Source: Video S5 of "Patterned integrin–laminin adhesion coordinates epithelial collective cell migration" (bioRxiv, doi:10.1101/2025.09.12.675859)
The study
The authors examine integrin receptors and laminin, a basement membrane component, in the posterior lateral line primordium (pLLP), a cohesive cluster of epithelial cells that migrates along the trunk of the zebrafish embryo and deposits neuromasts connected by interneuromast cells.

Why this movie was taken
It compares embryos lacking laminin α5 (lama5), integrin α6b (itga6b), or both. All carry cldnb:GFP (greyscale), a membrane-targeted GFP that labels the pLLP, deposited lateral line cells and also skin. Five stacked panels, labelled by genotype, top to bottom: lama5+/+;itga6b+/+ (sibling control); lama5+/+;itga6b-/-; lama5-/-;itga6b+/+; lama5-/-;itga6b+/-; lama5-/-;itga6b-/-. The pLLP is the bright cluster at the left of each panel at the start. Live spinning-disc imaging at 28°C, z-stacks with 5 µm spacing, one frame every 10 min. Printed clock 00:00 to 13:40 h. The legend gives a start around 26 hpf; the main text says 30 hpf. No scale bar is visible.

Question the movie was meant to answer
How do the movement and shape of the pLLP over time compare among these genotypes?

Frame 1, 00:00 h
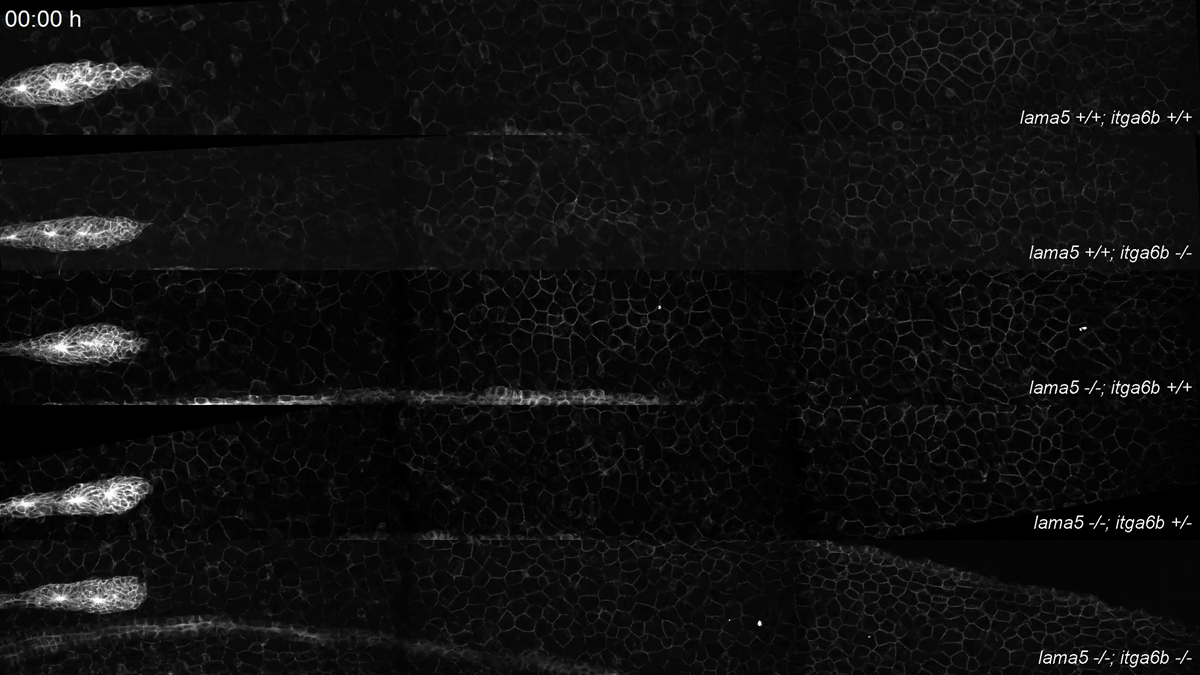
The posterior lateral line primordium is a cohesive cluster of epithelial cells that crawls toward the tail between the skin and the underlying muscle (PMC7688310). From other work, its cells follow Cxcl12a along the trunk, using a gradient they sharpen themselves because rear cells take the chemokine up through Cxcr7. Leading cells are more mesenchymal, while FGF signalling behind them gathers cells into apically constricted rosettes that are later deposited as neuromasts. To move, the cells must also grip something. Laminin in the skin's basement membrane is a candidate substrate and integrin α6, paired with β1 or β4, a candidate receptor; α6β1 binds laminin-511, which contains α5 (PMC8241838). Removing each alone and then both asks whether they act in one adhesion pathway or can partly cover for each other.

At the start, all five primordia are compact and their fronts line up almost exactly. The authors probably aligned the panels, so this shared starting point says nothing about how well each embryo migrated earlier. Cldnb:GFP concentrates in bright foci where membranes converge, marking rosette centres in every genotype, so apical constriction does not strictly require either gene. The control tapers to a narrow tip, whereas the double mutant's front is blunt and squared. That could be an early sign of weak leading-cell traction, but one embryo at one moment cannot establish it. The surrounding polygonal skin cells form a continuous sheet in all panels.

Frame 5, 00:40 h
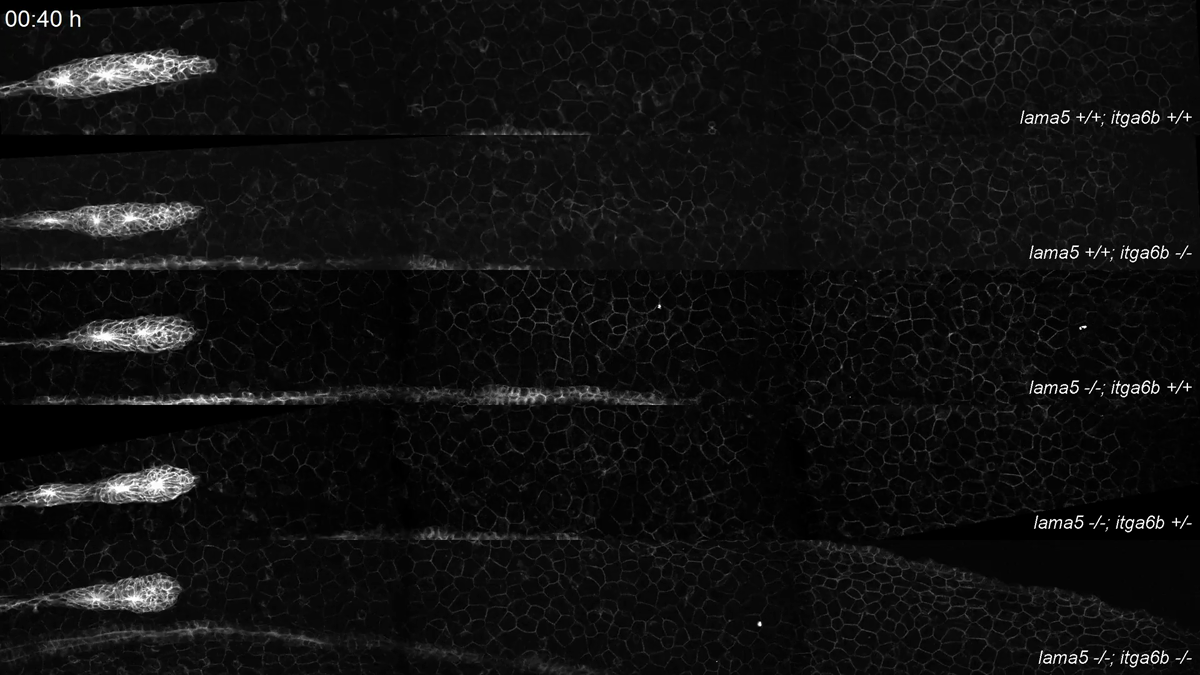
All five primordia crawl toward the tail, so neither laminin α5 nor integrin α6b is essential for movement, and only the double mutant clearly lags. Rosette centres of the control, both single-gene mutants and the lama5 mutant that has lost one itga6b copy advance by almost the same distance, while the double mutant's cover about four-fifths of it. Its tip lags more, at somewhat over half to two-thirds of the control's advance, so its leading cells may pull less or spread less. The other tips differ too little to rank, because the control's faint leading cells make its front hard to place. An early deficit only when both proteins are missing would fit partly overlapping contributions to grip, though 40 minutes in one embryo each is thin evidence.

The control stretches into a long, tapered cluster, while the double mutant stays shorter and round-fronted. The lama5 single mutant's front also squares off briefly, so a blunt tip is neither unique to double loss nor a stable trait. Rosette centres travel with each cluster, so cohesion holds. In the lama5−/−;itga6b+/− embryo, a narrowing neck separates a trailing rosette from the main body, probably the onset of neuromast deposition.

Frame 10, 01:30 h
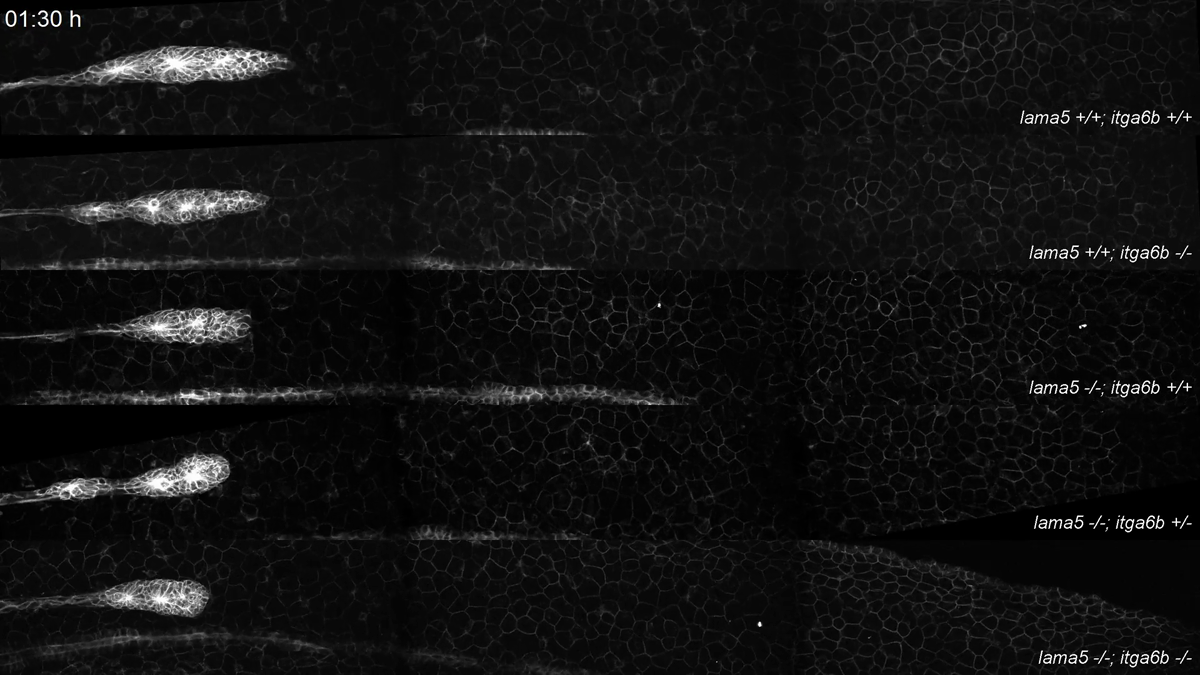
Grip may now limit the lama5-deficient primordia most when integrin α6b is also reduced. Over these 50 minutes the control's tip advances furthest, the itga6b mutant nearly keeps up, lama5−/−;itga6b+/− covers just under half the control's distance and the double mutant about two-fifths. The lama5 single mutant's tip covers only about two-thirds, but its rosette centres manage roughly 85%, so part of that shortfall is its front squaring off rather than the whole cluster slowing. Rosette centres in the two combined-loss embryos cover only about 60% and 45%, so there the whole body lags. The lama5−/−;itga6b+/− tip almost stalls in the last 20 minutes. Losing one integrin copy may therefore matter once laminin α5 is gone, which would suit receptor and ligand partly covering for each other, though one embryo each cannot exclude individual variation.

The control stays long and tapered, while the lama5−/−;itga6b+/− front rounds into a bulb, as if leading cells fail to spread and pull forward. Its trailing rosette still creeps tailward, but more slowly than the tip, so it is separating rather than already deposited. A similar neck begins to form in the itga6b mutant. Bright rosette centres persist everywhere, so slow migration is not simply loss of epithelial organisation.

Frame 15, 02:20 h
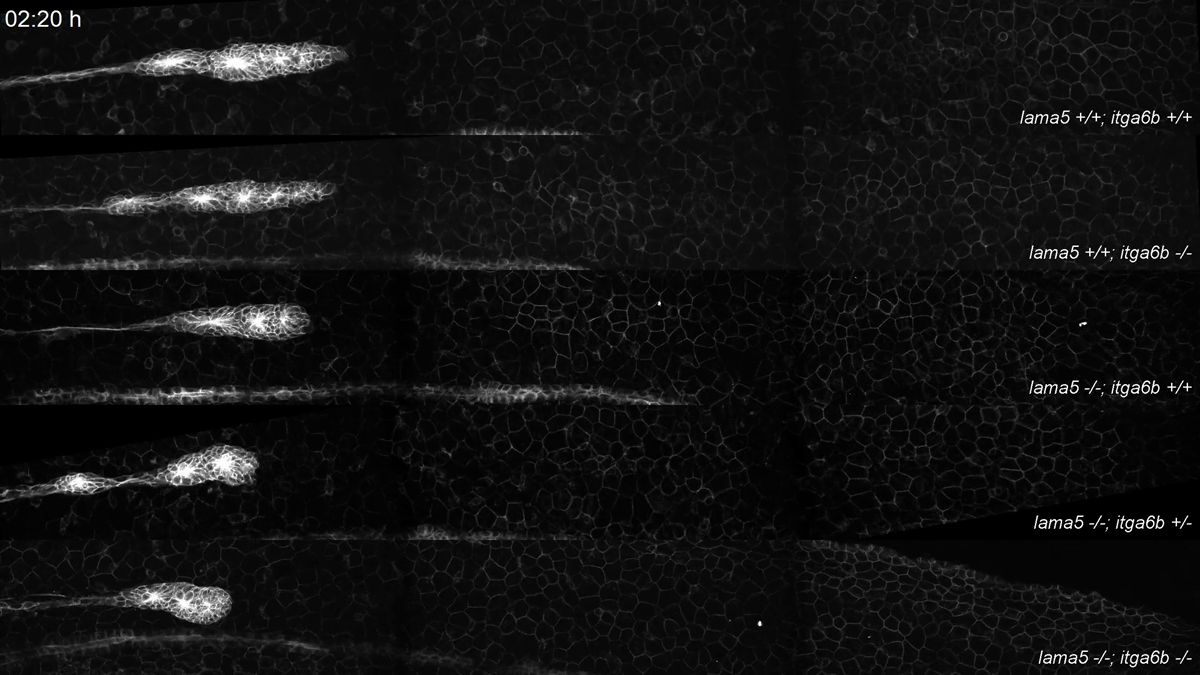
Both single-gene primordia keep pace with the control, so either laminin α5 or integrin α6b alone seems dispensable for normal speed here. Their tips advance slightly further than the control's, and their rosette centres move about the same distance. Only the combined losses stay slow: lama5−/−;itga6b+/− covers about 55% of the control's distance and the double mutant just over two-fifths. The former recovers from its near-stall, and both creep steadily, suggesting weak but persistent traction rather than arrest. Partial compensation by other laminins or integrins would explain this pattern.

The lama5 single mutant stays blunt-fronted yet fast, so a rounded front alone does not predict slow migration.

In lama5−/−;itga6b+/−, the trailing rosette has nearly stopped while the main body moves on, drawing a thin cell strand between them. It looks deposited, so slow migration does not block release. The itga6b mutant's trailing rosette lags but still moves tailward. In the double mutant a third rosette centre becomes distinct just behind the front, so its leading region still turns cells into new rosettes while crawling slowly.

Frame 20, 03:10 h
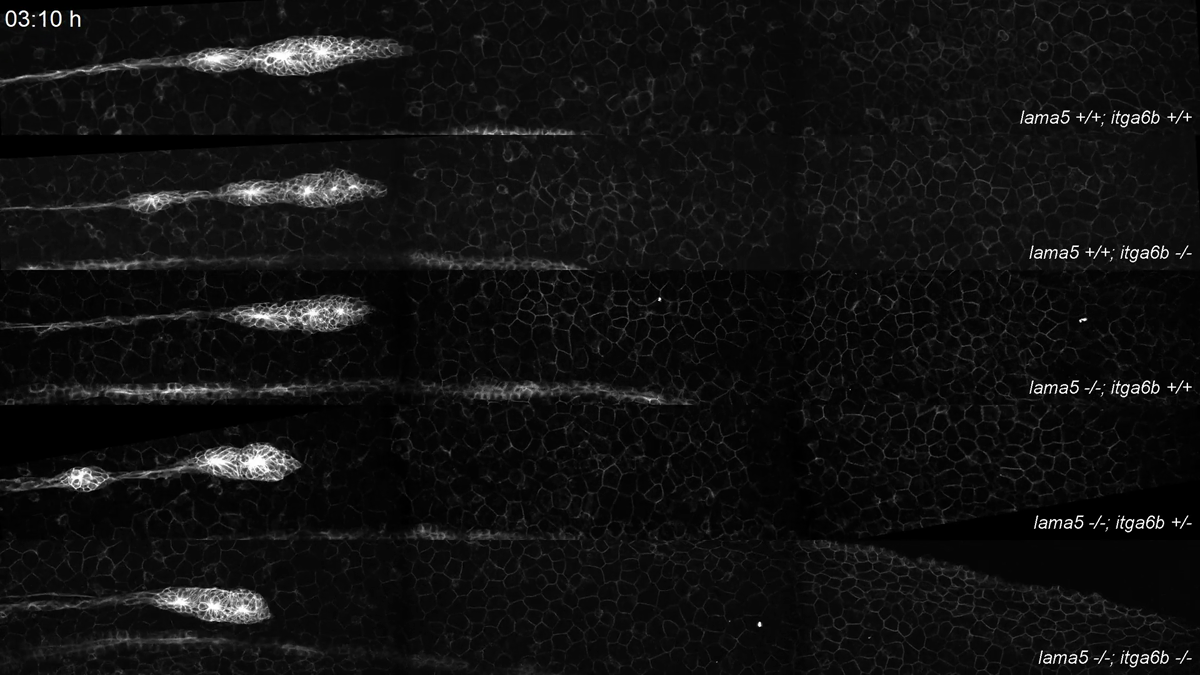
The combined-loss primordia gain speed, so whatever adhesion remains still supports substantial traction. The lama5−/−;itga6b+/− and double-mutant tips each cover roughly 70% of the control's distance, up from about 55% and just over two-fifths. The lama5 mutant matches the control and the itga6b mutant's tip manages slightly less, but rosette centres in both singles move at least as far as the control's, so neither is slowed as a body.

Front shape is just as changeable. The lama5 mutant's blunt front tapers, and the lama5−/−;itga6b+/− bulb ends with a pointed tip, probably as leading cells spread forward. The double mutant lengthens somewhat but stays blunt. Tapering therefore requires neither laminin α5 nor a full dose of integrin α6b.

The deposited lama5−/−;itga6b+/− rosette stays almost in place and rounds into a compact cluster, supporting release as a proneuromast. The itga6b mutant's trailing rosette moves about half as far as its tip, stretching the neck between them, and a shallower neck forms in the control. The double mutant's rear rosette still travels with the cluster.

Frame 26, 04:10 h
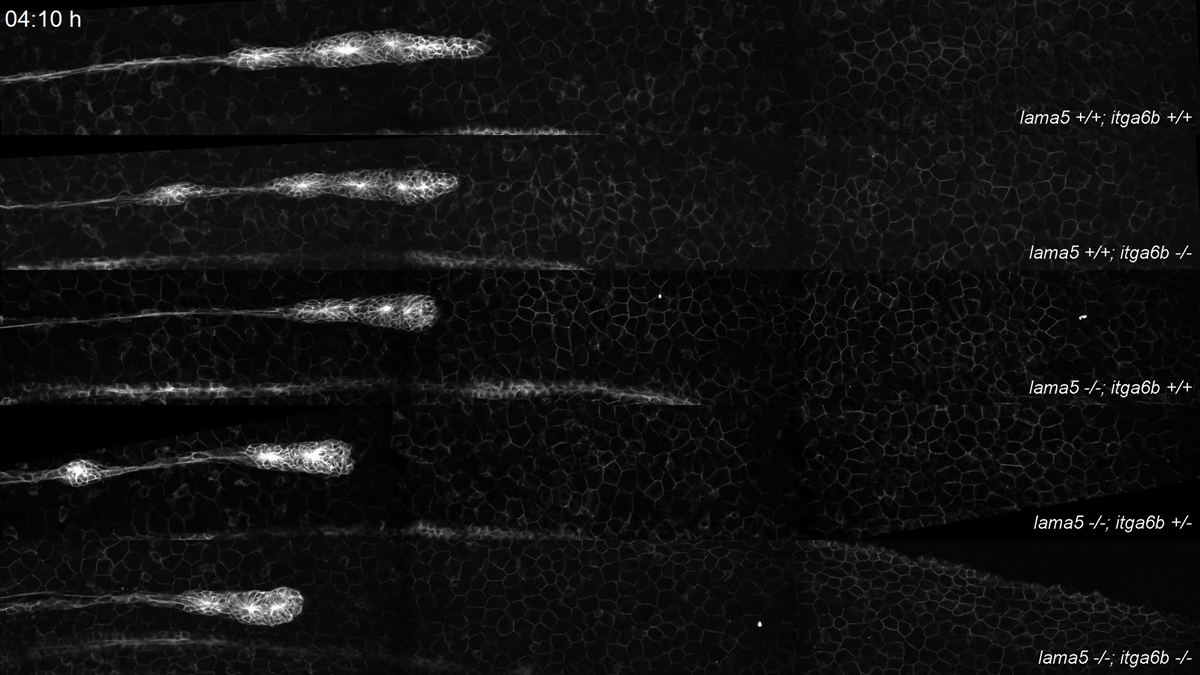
The double-mutant primordium falls behind again, so its earlier gain in speed was not sustained. Its tip creeps steadily but covers only about 40% of the control's distance, whereas lama5−/−;itga6b+/− holds near 60% and the single mutants reach about 80–90%. The control's lead comes partly from stretching its tip: measured by rosette centres, lama5−/−;itga6b+/− keeps about four-fifths of the control's pace, and the double mutant only about half. In these embryos, one remaining itga6b copy may preserve some traction when laminin α5 is absent.

All three lama5-deficient primordia end with blunt or bulbous fronts, including lama5−/−;itga6b+/−, which loses its recent point, while the control draws out a slender tip. Laminin α5 may help leading cells spread into a stable taper, but the fast lama5 single mutant shows again that a blunt front can still pull effectively.

The itga6b mutant's trailing rosette slows to under a third of its tip's speed, approaching deposition, and the control's slows to about half. The double mutant narrows behind its front bulb, and over the last half hour its rear rosette falls to about half its tip's speed, so it is starting to separate but has not yet stopped.

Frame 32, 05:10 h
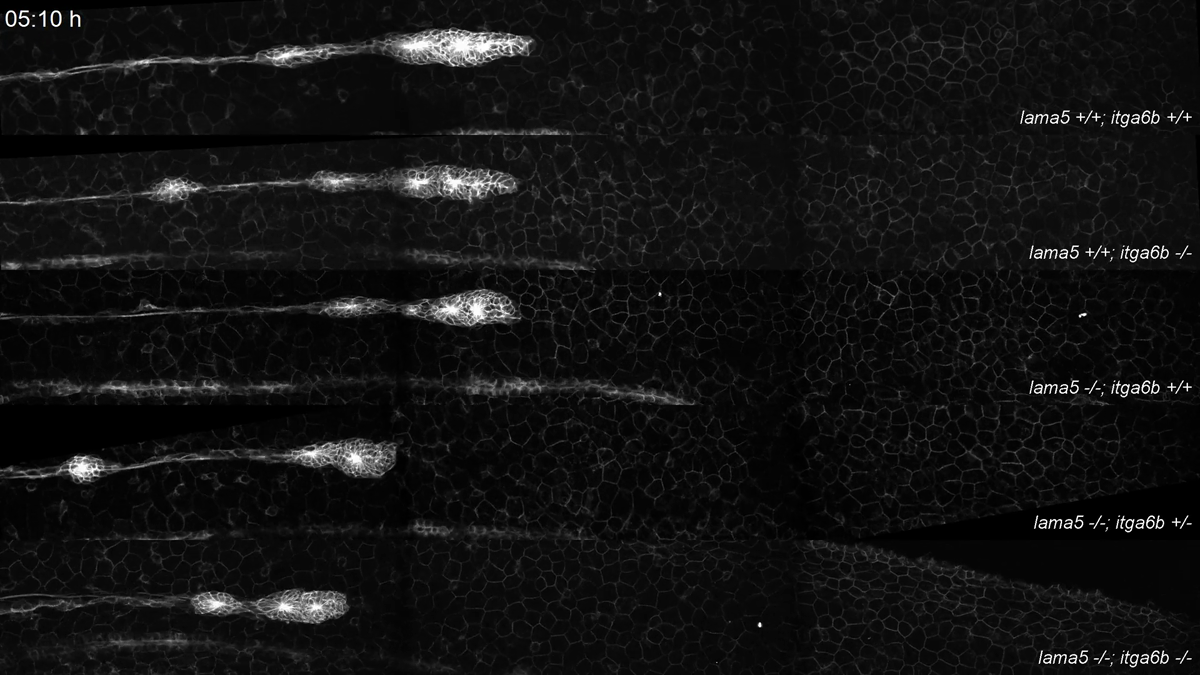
Proneuromast release now spreads to most of these embryos, including the double mutant. The double mutant's rear rosette slows almost to a stop by about 04:30 while the main body pulls away, leaving a narrow neck. The itga6b mutant's first trailing rosette is stationary and looks deposited, and a second is now lagging. Rear rosettes in the control and lama5 mutant also fall behind, so release needs neither gene.

The control's tip stalls from about 04:20 to 04:40 as its slender front shortens and the body bunches up behind it, then it advances again. Its rosette centres keep moving at their earlier pace, so this is probably a reshaping of the leading cells rather than lost traction. The double mutant and lama5−/−;itga6b+/− therefore nearly match the control's tip advance without being rescued: their rosette centres cover only about 45% and 60% of the control's distance, and both still trail far behind. The lama5 mutant's tip gains about one and a half times as much as the control's and draws level with the itga6b mutant, but its rosette centres move no faster than the control's, so this too reflects front shape. The control's taper is evidently unstable, which weakens the suggestion that laminin α5 stabilises it.

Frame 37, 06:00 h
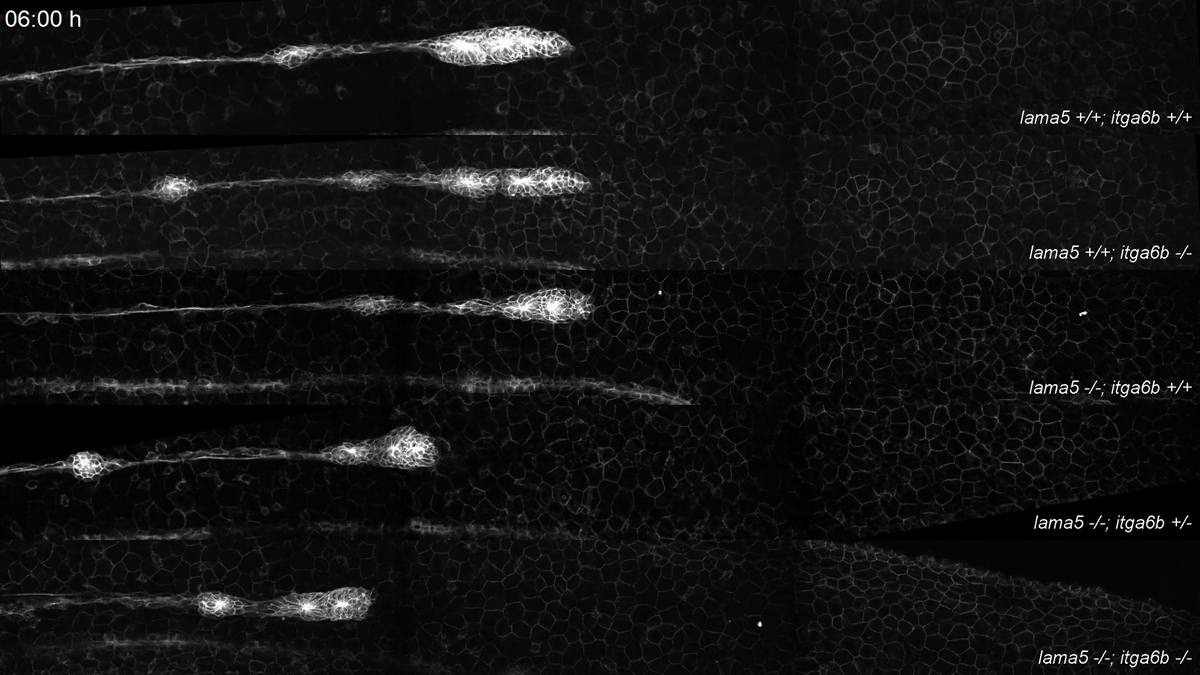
Single-gene primordia now move faster than the control, so losing laminin α5 or integrin α6b alone is clearly compatible with strong traction. Both single-mutant tips advance almost twice as far as the control's and pass it. The control's tip barely moves until about 05:30 and then picks up, while its rosette centres keep coming forward at about 60% of the single mutants' pace, so its body shortens and thickens. Unlike the brief tip pause before, this is a slowing of the whole cluster, for reasons the movie does not show, and it makes the control a weak speed reference here. Against the single mutants, lama5−/−;itga6b+/− covers nearly 60% and the double mutant about a third, so the combined-loss deficit persists.

The lama5−/−;itga6b+/− front veers to one side, then rounds into a bulb with two rosette centres crowded together, perhaps because leading cells grip too weakly to hold a straight course or to keep the cluster stretched.

The double mutant's rear rosette stays put, confirming release, and the control's nearly stops. In the itga6b mutant, a further rosette starts to pinch off behind the front.

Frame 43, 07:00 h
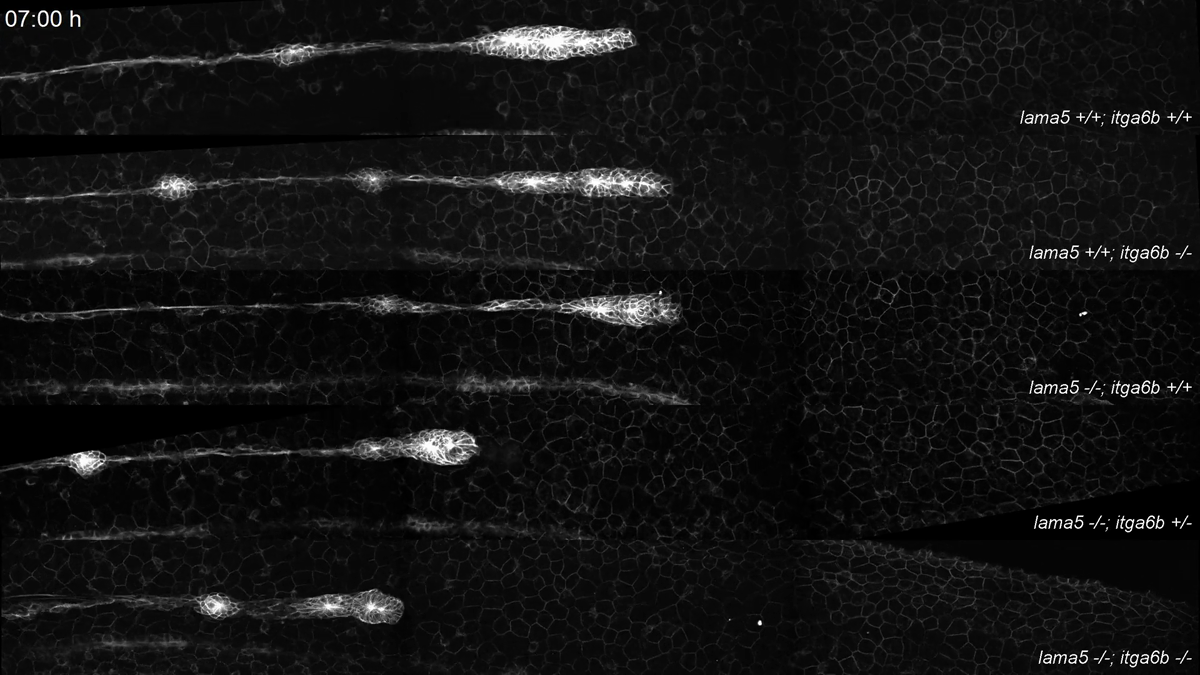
Control traction partly recovers: the primordium moves more steadily and stretches from a thick body into a longer one with a slender tip. Both single-gene primordia still outrun it by roughly a third. Only combined loss remains strongly limiting: lama5−/−;itga6b+/− covers about 65% of the control's distance and the double mutant just under half, or about half and about a third of the single mutants' distances.

The lama5−/−;itga6b+/− bulb realigns with the trunk and lengthens, so its veer was a correctable wobble. The double mutant's front rounds into a bulb ahead of a narrow waist, yet both parts advance, perhaps because weak grip at the front transmits little stretch. By 07:00 that bulb holds two apical centres lying almost side by side.

The control's rear rosette is now stationary, and the itga6b mutant's second one nearly stops and compacts into a proneuromast. Its next rosette is still part of the moving cluster: the sharp notch broadens into a shallow waist, and the rosette travels at about four-fifths of the tip's pace, so it is separating slowly. Behind the lama5 primordium, elongated cells trail in a thinning chain, probably future interneuromast cells.

